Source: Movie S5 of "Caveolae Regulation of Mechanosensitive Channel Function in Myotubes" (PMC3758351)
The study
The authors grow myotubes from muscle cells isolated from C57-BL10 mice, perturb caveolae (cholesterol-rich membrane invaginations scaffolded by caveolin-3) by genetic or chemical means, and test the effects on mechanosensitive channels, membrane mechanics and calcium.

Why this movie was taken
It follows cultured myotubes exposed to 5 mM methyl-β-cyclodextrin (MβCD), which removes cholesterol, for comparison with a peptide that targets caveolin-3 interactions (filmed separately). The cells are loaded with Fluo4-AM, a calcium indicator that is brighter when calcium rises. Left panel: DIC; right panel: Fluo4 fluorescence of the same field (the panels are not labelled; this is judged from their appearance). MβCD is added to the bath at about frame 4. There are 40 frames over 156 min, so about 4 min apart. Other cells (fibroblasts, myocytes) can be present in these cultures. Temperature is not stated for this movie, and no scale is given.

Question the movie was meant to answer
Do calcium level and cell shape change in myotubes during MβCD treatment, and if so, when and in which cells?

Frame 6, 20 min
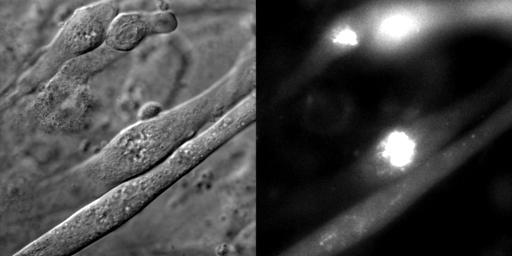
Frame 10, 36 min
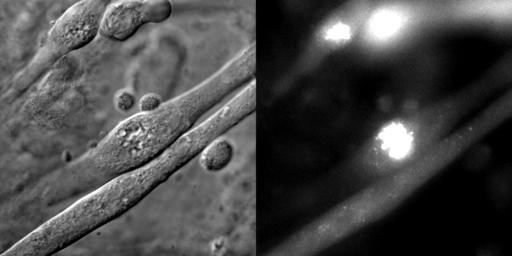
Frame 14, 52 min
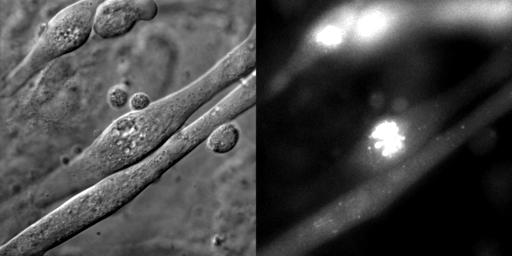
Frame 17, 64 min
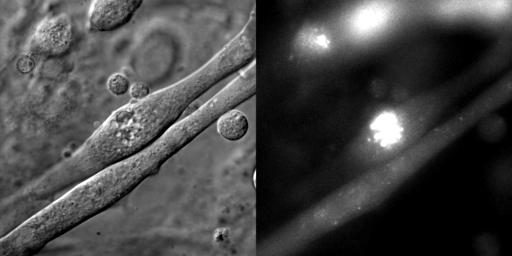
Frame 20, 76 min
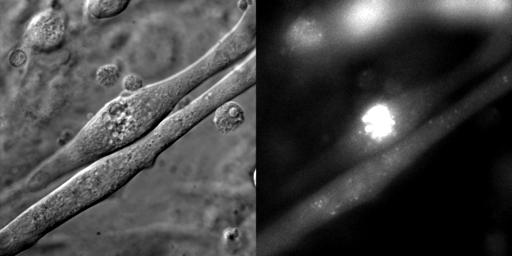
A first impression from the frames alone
The dye-trapping cluster loses its grainy edge while the cytosolic signal climbs, before the cell collapses. Seen: through about 36 min the cluster has a ragged, punctate border. From 40 to 56 min the border becomes smooth and rounded, over the same interval in which diffuse Fluo4 in the tapering end is raised. After the collapse at 60 min the cluster shrinks, and it is almost gone by 72 min. The upper myotube's cluster stays ragged and sharp throughout, so a field-wide focus change does not explain the smoothing. Inference: the organelles may swell or begin to leak before the cell fails. If so, part of the apparent calcium rise is released dye or organelle calcium rather than entry through surface channels. The earlier reading treated emptying as a consequence of collapse. The main alternative is that this cell alone lifted out of focus as it retracted.

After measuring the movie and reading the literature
Cluster looks smoother mostly because surrounding glow brightened
In one muscle-culture cell treated with a cholesterol-removing drug, an overexposed bright spot seems to swell and smooth before the cell fails, but brightening of the surrounding glow accounts for about half to nearly all of the change, so it does not show that organelles leaked first.

The first reader saw a dye-filled cluster in one cell become smooth while the cell's diffuse Fluo-4 rose, before collapse, and suggested that organelles leak first. The tests that would settle this (z-stacks, a lysosome marker, an encoded calcium sensor) cannot be run on this movie.

The appearance is real in 1 of 2 cluster-bearing cells. The clipped cluster grows from 233-247 px at 32-36 min to 368 px at 56 min, and its edge gradient falls from about 23 to 16. True rounding is weak.

The main cause is probably optical. The cluster sits at the display ceiling. Brightening around a clipped object moves its outline outward and hides its ragged flank. Adding brightening measured just outside the cluster to frame 9 reproduces the area to within 1-7%. This result is sensitive, however: using only distant regions away from the bright neighbour, it explains about half to two thirds of the growth and predicts too steep an edge. A negative control on the central cell worked at frames 7-8 but failed in frames 12-15 because clipped values cannot be recovered when signal falls. So a residual remains, larger in the last two frames. It could be neighbour glow, thickening, granule movement or leak.

A natural control supports the optical reading. At 24 min this cell alone brightens for one frame. The cluster becomes as large and soft (342 px), then is mostly restored 4 min later (249 px). Every version of the prediction comes close for this frame (340-360 against 361 px). Organelle rupture would not be expected to reverse so fast. It is a single event, and calling it calcium is inference.

Pure swelling is a poor fit: enlarging the clipped image by 1-2 px leaves the edge steep at 22.6, unlike the observed 17-18, and DIC granule width is constant. Defocus is also a poor fit, since fine texture persists. In the central cell granules do become vacuolated, yet the cluster stays lobed until it collapses at 104 min. In both cells, 2 of 2, the clipped cluster is lost at or after collapse.

Movie S4 offers no clean repeat because focus changes; Movie S3 has no calcium dye.

The paper reports disruption and slow calcium leak in some MβCD myotubes but I found no mention of these clusters. The nearest paper I opened shows MβCD making lysosomes easier to rupture in fibroblasts. Organelle leak is therefore plausible in principle, but edge smoothing is not evidence for it. The source of the diffuse rise stays open.

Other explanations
1. Organelles leak or swell before collapse (about 12%). For: unexplained growth up to about half in frames 14-15 under the strictest test, and rising with time; clusters lose dye after collapse; MβCD destabilises lysosomes in fibroblasts. Leak could itself supply the diffuse rise, which the contour test cannot exclude. Against: no change in DIC granule width, reversible frame 7 event. In the central cell granules become vacuolated in DIC (contrast 25 to 31 by frame 20) yet its cluster stays lobed until collapse.
2. Granules rearrange or the cell thickens while retracting, adding blurred signal near the cluster (about 10%). For: DIC correlation to frame 10 falls from 0.92 to 0.71 over frames 11-15. Could supply the residual.
3. This cell lifts out of focus at 40-56 min (about 6%). Against: texture and DIC contrast unchanged. DIC contrast falls to about 15-17 after collapse, so lifting may contribute to later fading.
4. Field-wide focus, exposure or bleaching (under 2%). Lower myotube goes 82 to 75 in frames 10-15 while this cell rises.

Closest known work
Nearest: PMC3500374 (opened). Same: MβCD lowers lysosomal cholesterol and shortens the lag to lysosomal rupture. Differs: human NPC1 fibroblasts, 0.4-0.5 mM for 1 h then 24 h chase, provoked rupture, no Fluo-4. Left as new here: nothing established; only an untested possibility in myotube cultures.
- PMC2993955 (opened). Same: a cyclodextrin gives enlarged vesicles and release of lysosomal enzyme. Differs: HPB-CD, wild-type and NPC1 mouse cells, exocytosis.
- PMC5335656 (opened). Same: 5-7.5 mM MβCD with Fluo-4, raised calcium and more spikes. Differs: rat cardiomyocytes, no clusters or collapse.
- PMC7181174 (not opened, abstract). Leaked organelle indicator confounds readout; Mag-Fluo-4, ER.
- PMC3758351 (source, read in part).

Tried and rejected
Defocus. Field-wide exposure change. Granule swelling by DIC autocorrelation, no change. Threshold relative to cytosol: area still rose 316 to 384 in frames 10-12, against pure additive brightening as measured from that patch, and it failed in frames 13-15 by merging with the neighbour. Uniform offset of 18-24 grey levels on frame 10: areas 306-316, edge too steep at 21.2-19.9. Adjacent patch itself rose only about 8-20 grey levels, against an interpolated 34-47 at the cluster. Central-cell prediction control failed in frames 12-15. S4 as a repeat: DIC contrast drops 30.2 to 22.5 as the cluster softens. Dye balance: impossible with clipping. Z-stacks, lysosome dye and an encoded sensor: not available.

